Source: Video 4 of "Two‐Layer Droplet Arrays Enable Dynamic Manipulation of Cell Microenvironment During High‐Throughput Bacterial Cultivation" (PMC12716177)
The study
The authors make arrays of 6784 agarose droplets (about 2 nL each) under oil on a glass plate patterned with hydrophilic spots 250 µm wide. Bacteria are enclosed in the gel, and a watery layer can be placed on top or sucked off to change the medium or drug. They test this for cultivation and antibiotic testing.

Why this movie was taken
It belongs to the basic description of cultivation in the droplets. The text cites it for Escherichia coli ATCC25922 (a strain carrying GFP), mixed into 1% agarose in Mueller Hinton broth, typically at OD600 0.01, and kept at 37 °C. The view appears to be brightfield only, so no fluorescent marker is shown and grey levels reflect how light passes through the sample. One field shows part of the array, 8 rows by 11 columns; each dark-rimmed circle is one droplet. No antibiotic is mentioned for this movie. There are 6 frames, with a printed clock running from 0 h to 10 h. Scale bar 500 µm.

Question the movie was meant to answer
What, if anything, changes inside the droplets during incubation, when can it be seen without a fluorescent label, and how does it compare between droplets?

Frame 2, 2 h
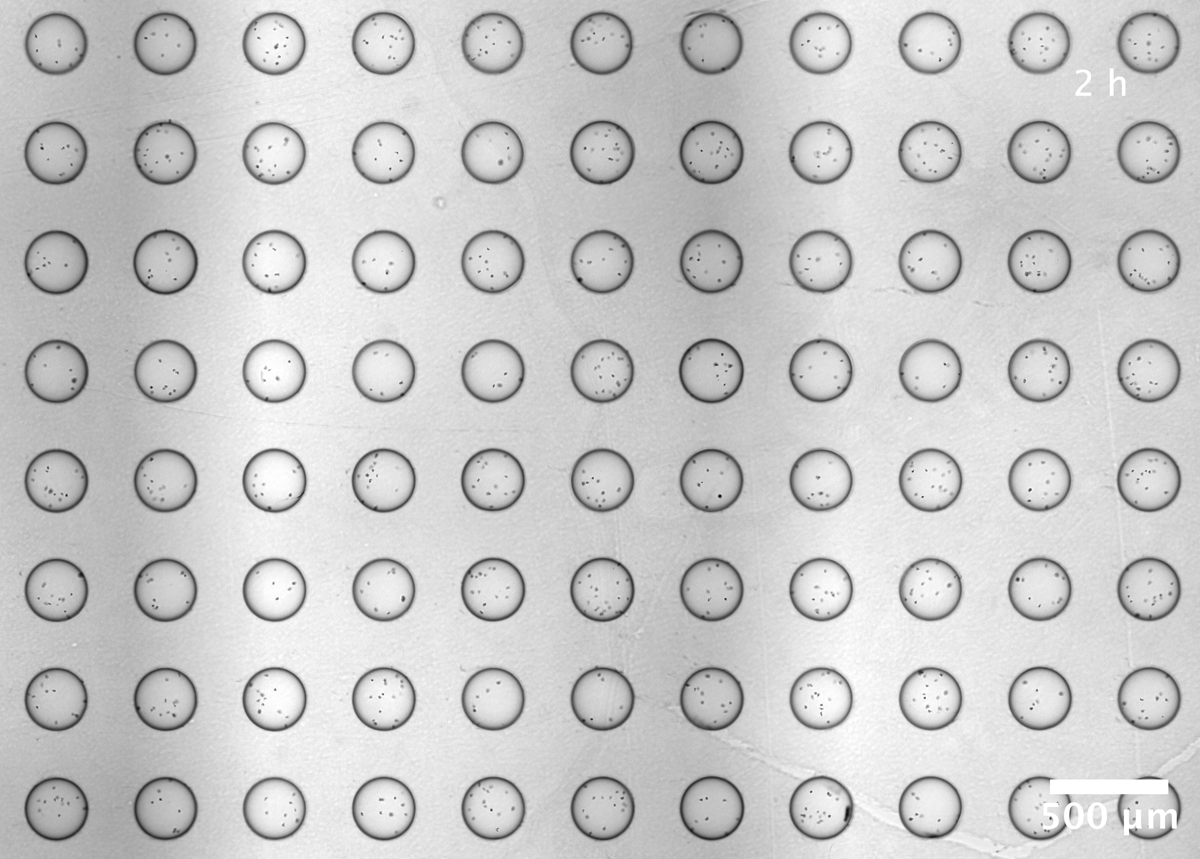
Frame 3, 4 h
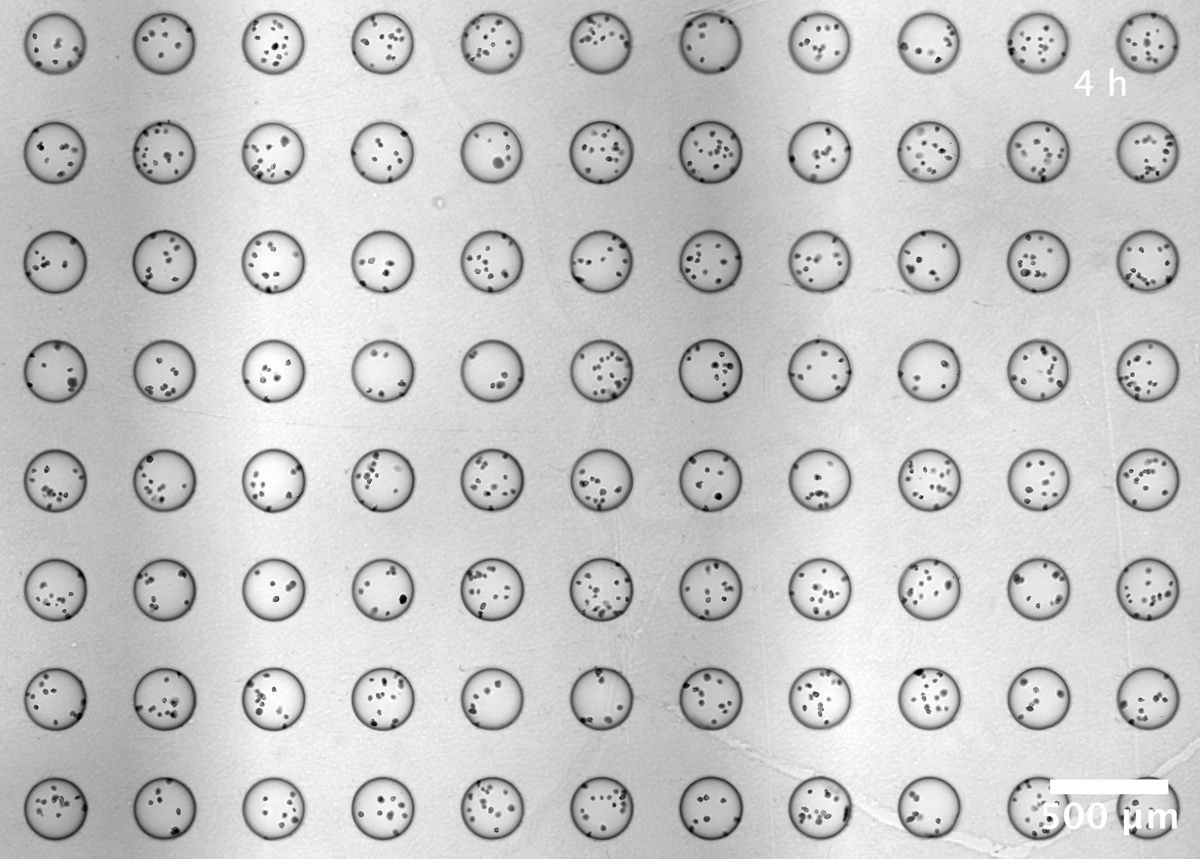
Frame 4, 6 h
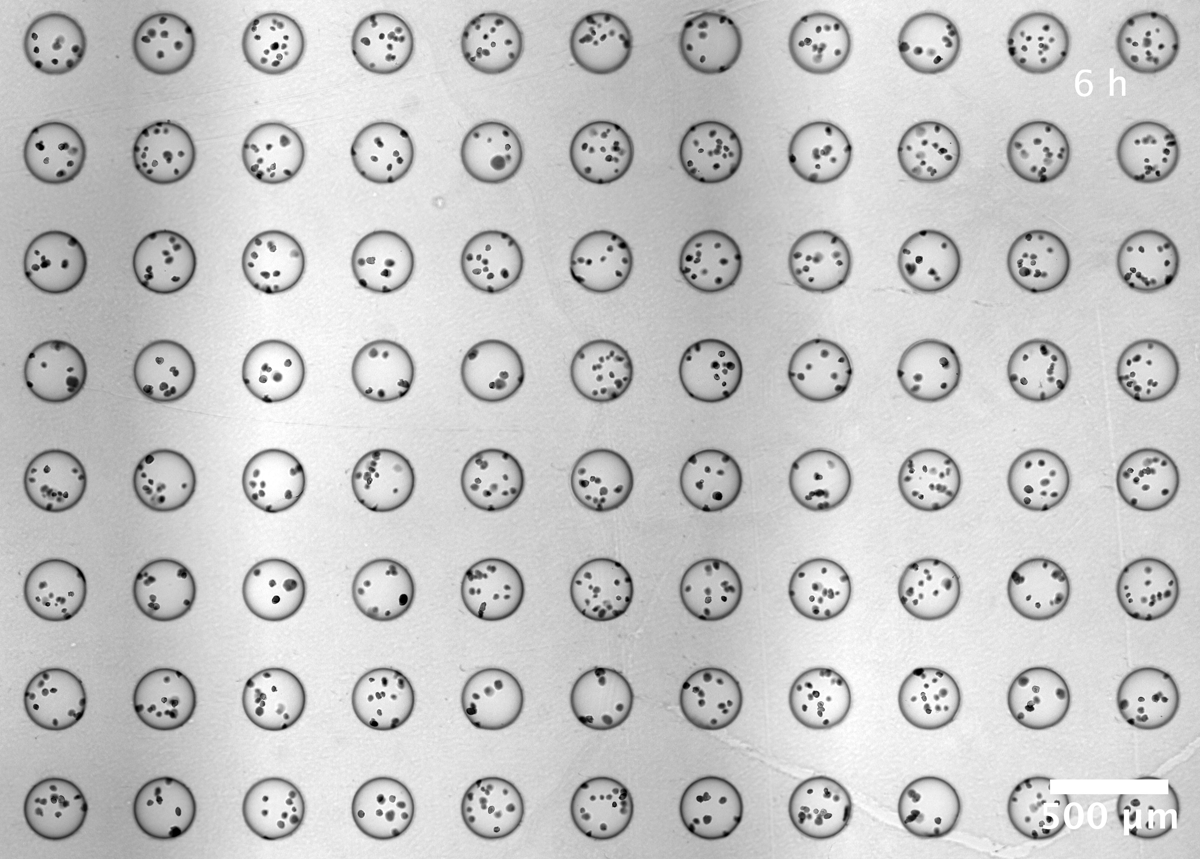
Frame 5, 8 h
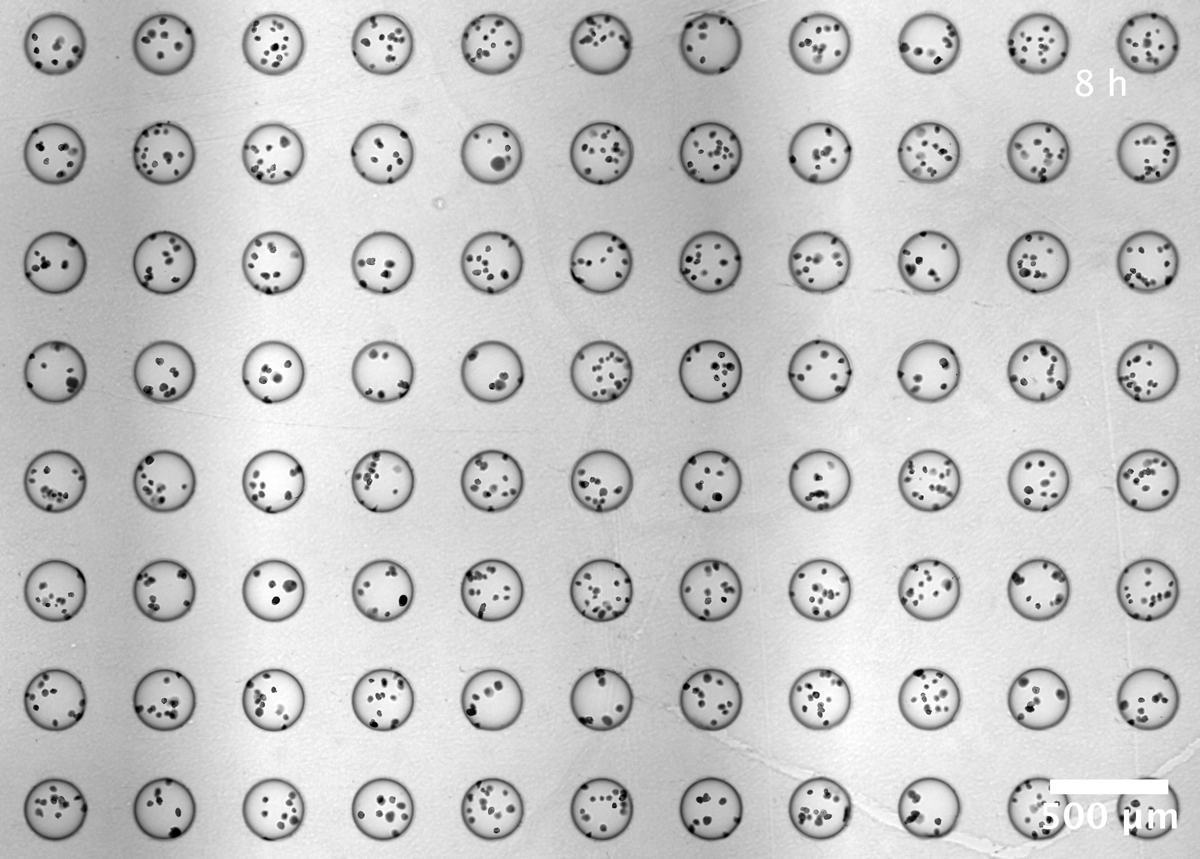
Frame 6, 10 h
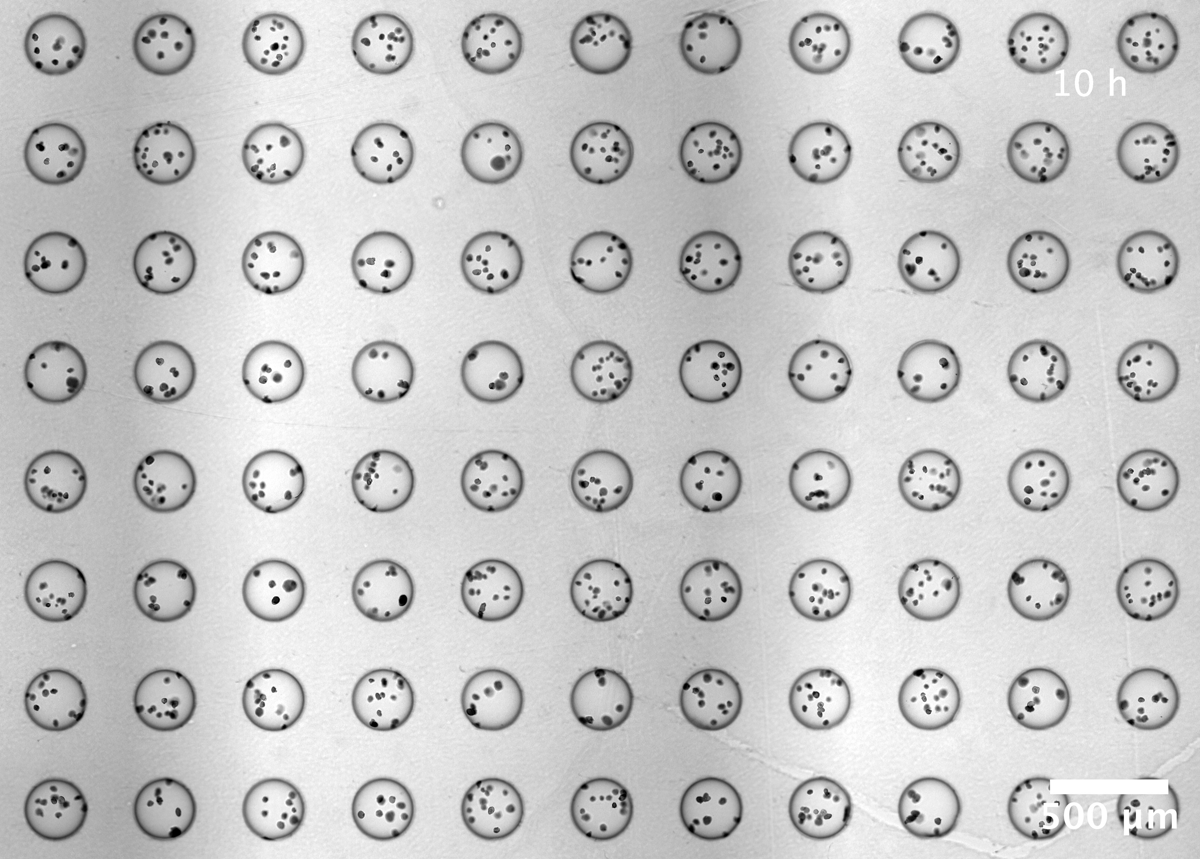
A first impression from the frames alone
Visible colony size is too bulky for the broth available. Seen: isolated colonies reach about 30 µm, around ten per droplet. Known: rich broth typically reaches about 1-3 billion E. coli per mL, so 2 nL should carry only several thousand cells. Solid 30 µm spheres would hold well over ten times that. A 2 nL cap on a 250 µm spot should be only about 70 µm high (geometric estimate), so the widest colonies cannot easily be spheres. Inference: colonies are thin lenses or sheets, loosely packed, enlarged by matrix or split gel, broadened by blur, or fed by more than the droplet's own broth, for example if an aqueous layer was used. The last option would also undermine the fixed-ration reading.

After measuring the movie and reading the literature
Are droplet colonies too bulky for their broth?
If treated as solid balls, the E. coli colonies in nearly all of the 77 measured 2 nL gel droplets look somewhat too bulky for their broth, but with published cell volumes and an assumed (unmeasured) broth ceiling the excess is about one- to threefold, and colony shape and packing could not be measured.

The claim needs three tests: colony height and packing, cell counts, and a matched run with and without overlay. None can be run on this brightfield movie, so shape and packing remain unknown. What can be measured is width, darkness and number in 77 droplets.

Empty droplets gain about ten resolved colonies each. Isolated colonies reach a median width of 20 µm at 4 h and 24-25 µm from 6 h; 101 of 535 are at least 30 µm at 8 h. Correcting for blur, if they are translucent spheres, moves the median to about 29 µm, near the reader's figure. The dome is 75 µm high, so ordinary colonies fit as spheres (391/391). The reader's geometric objection holds, marginally, for one 63 µm colony.

As spheres they fill 4.0% of the droplet, or 6.5% blur-corrected. The reader's limit of 1-3 billion cells per mL is only OD 0.5-1.4 in published conversions. At 60% packing the spheres equal OD 6.6 or 10.9. Against an assumed ceiling of OD 4-6 the excess is 1.1-2.7 times. This goes partly against a simple dismissal: 55/77 droplets exceed OD 6 raw, all 77 blur-corrected, and against the reader's own limit 69/77 exceed tenfold when corrected (3/77 raw). The mismatch for solid spheres is therefore real but modest, and its size depends on a ceiling nobody measured here.

Could colonies be flat? The darkness-width relation cannot say: 10-15% width error makes spheres look like the data, and another regression points the other way. One 63 µm colony, no darker than ordinary ones, is a single suggestive case.

Overlay feeding during the movie is unlikely: the rim keeps the bare-gel footprint, and Fig S6 shows overlays as wider, thicker rims. An overlay removed earlier is not excluded. The fixed-ration reading is not undermined: the dependence of total optical mass on colony number falls from slope 0.61 at 2 h to 0.17 at 10 h (intervals 0.44-0.77 and 0.05-0.27), and growth stops by 6-8 h. The limiter itself is untested.

The paper reports no E. coli colony volume or budget. Sparse viable packing in 3-d E. coli colonies and fixed total yield with ellipsoidal colonies in agarose beads are known. What remains is a rough volume estimate in a new format.

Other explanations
(a) Colonies substantially loose, matrix-rich or thin, so that volume really exceeds cell content several-fold: about 20%. For: PMC5549765 inferred about 3% viable occupancy in soft agar; blur-corrected volumes exceed OD 6 in 77/77 droplets; the one 63 µm colony. Against: strong attenuation (median 0.67), but weakly calibrated. Needs confocal stacks and cell counts; cannot be run here.
(b) Nutrients from an aqueous overlay present during the movie: about 3%. Against: rim diameter 241-253 µm at its minimum and 263-271 µm at the outer half-level, throughout, against 328 µm for two-layer droplets (Table S1). Fig S6 shows the two-layer rim as wider and thicker, and the bare-after-removal rim as thin, like the movie (by eye). Circle fits in Videos S1 and S3 were noisy (two-layer 296-315, bare 199-264 µm). An overlay added and removed before filming is not excluded; it would replace like with like if both are broth (inference).
(c) Optical enlargement alone: about 7%. The blur model works against it for translucent spheres (true size larger than measured); refraction untested.
(d) Higher yield in gel or in well-aerated nanodroplets: about 5%. PMC5549765 found over twofold higher density in 3-d colonies than liquid; untested here. Split gel: unresolved at this resolution, not scored.
Fixed-ration reading: supported within this field. Slope of total optical mass on colony count (77 droplets, bootstrap 95%): 2 h 0.44-0.77, 4 h 0.38-0.59, 10 h 0.05-0.27; fall from 4 h to 10 h 0.25-0.41; 10 h to 2 h ratio 0.28 (0.09-0.42). It is not zero, so totals are nearly, not fully, fixed. Count error lowers all slopes; rim colonies are missing. The limiter (nutrient, oxygen, waste) is untested.

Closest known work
Nearest: PMC5549765 (opened, passages): E. coli colonies in 3-d soft agar; viable packing inferred at 0.03 CFU/µm³, about 3% of space, and over twofold higher final density than liquid. Same: colony volume larger than viable cell number predicts. Differs: 0.35% agar, minimal medium, CFU counts, no droplets.
PMC10058504 (opened, passages): E. coli in 240 nL agarose microbeads; ellipsoidal colonies by confocal, size inverse to inoculum through limited nutrients, 1e5-1e6 cells per bead, occupancy below 0.5%. Same: fixed ration, non-spherical colonies. Differs: M9-based medium, about 100 times the volume, roughly tenfold lower occupancy than the sphere estimate here.
PMC3146540 (opened, passages): cell volume per OD, used for the budget.
PMC4208374 and PMC4114546 (search abstracts only): flat-to-bulk transition at a glass-agarose interface; oblate tumours in stiff gel.
PMC9815083 was opened but gave no usable comparison.
Left as new: only the volume estimate of about 4-6.5% (as spheres) in 2 nL rich-broth droplets, unverified in depth.

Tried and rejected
Shape from attenuation slope: rejected as evidence; width noise or choice of regression moves it across both predictions. Absolute optical biovolume: too dependent on display offset. Footprint fits in Videos S1 and S3: noisy, inner and outer edges mixed; the same fit on the main movie gave 231-255 µm. Sphere-in-dome test: 391/391 selected interior colonies fit, so geometry rules out spheres for none of these, but the 63 µm colony had been split and was checked by hand. Fit fraction of 34% for widths over 35 µm was dominated by faint rim patches and discarded. Volume totals including those patches (7.4% at 8 h) were replaced by filtered ones (6.5%).

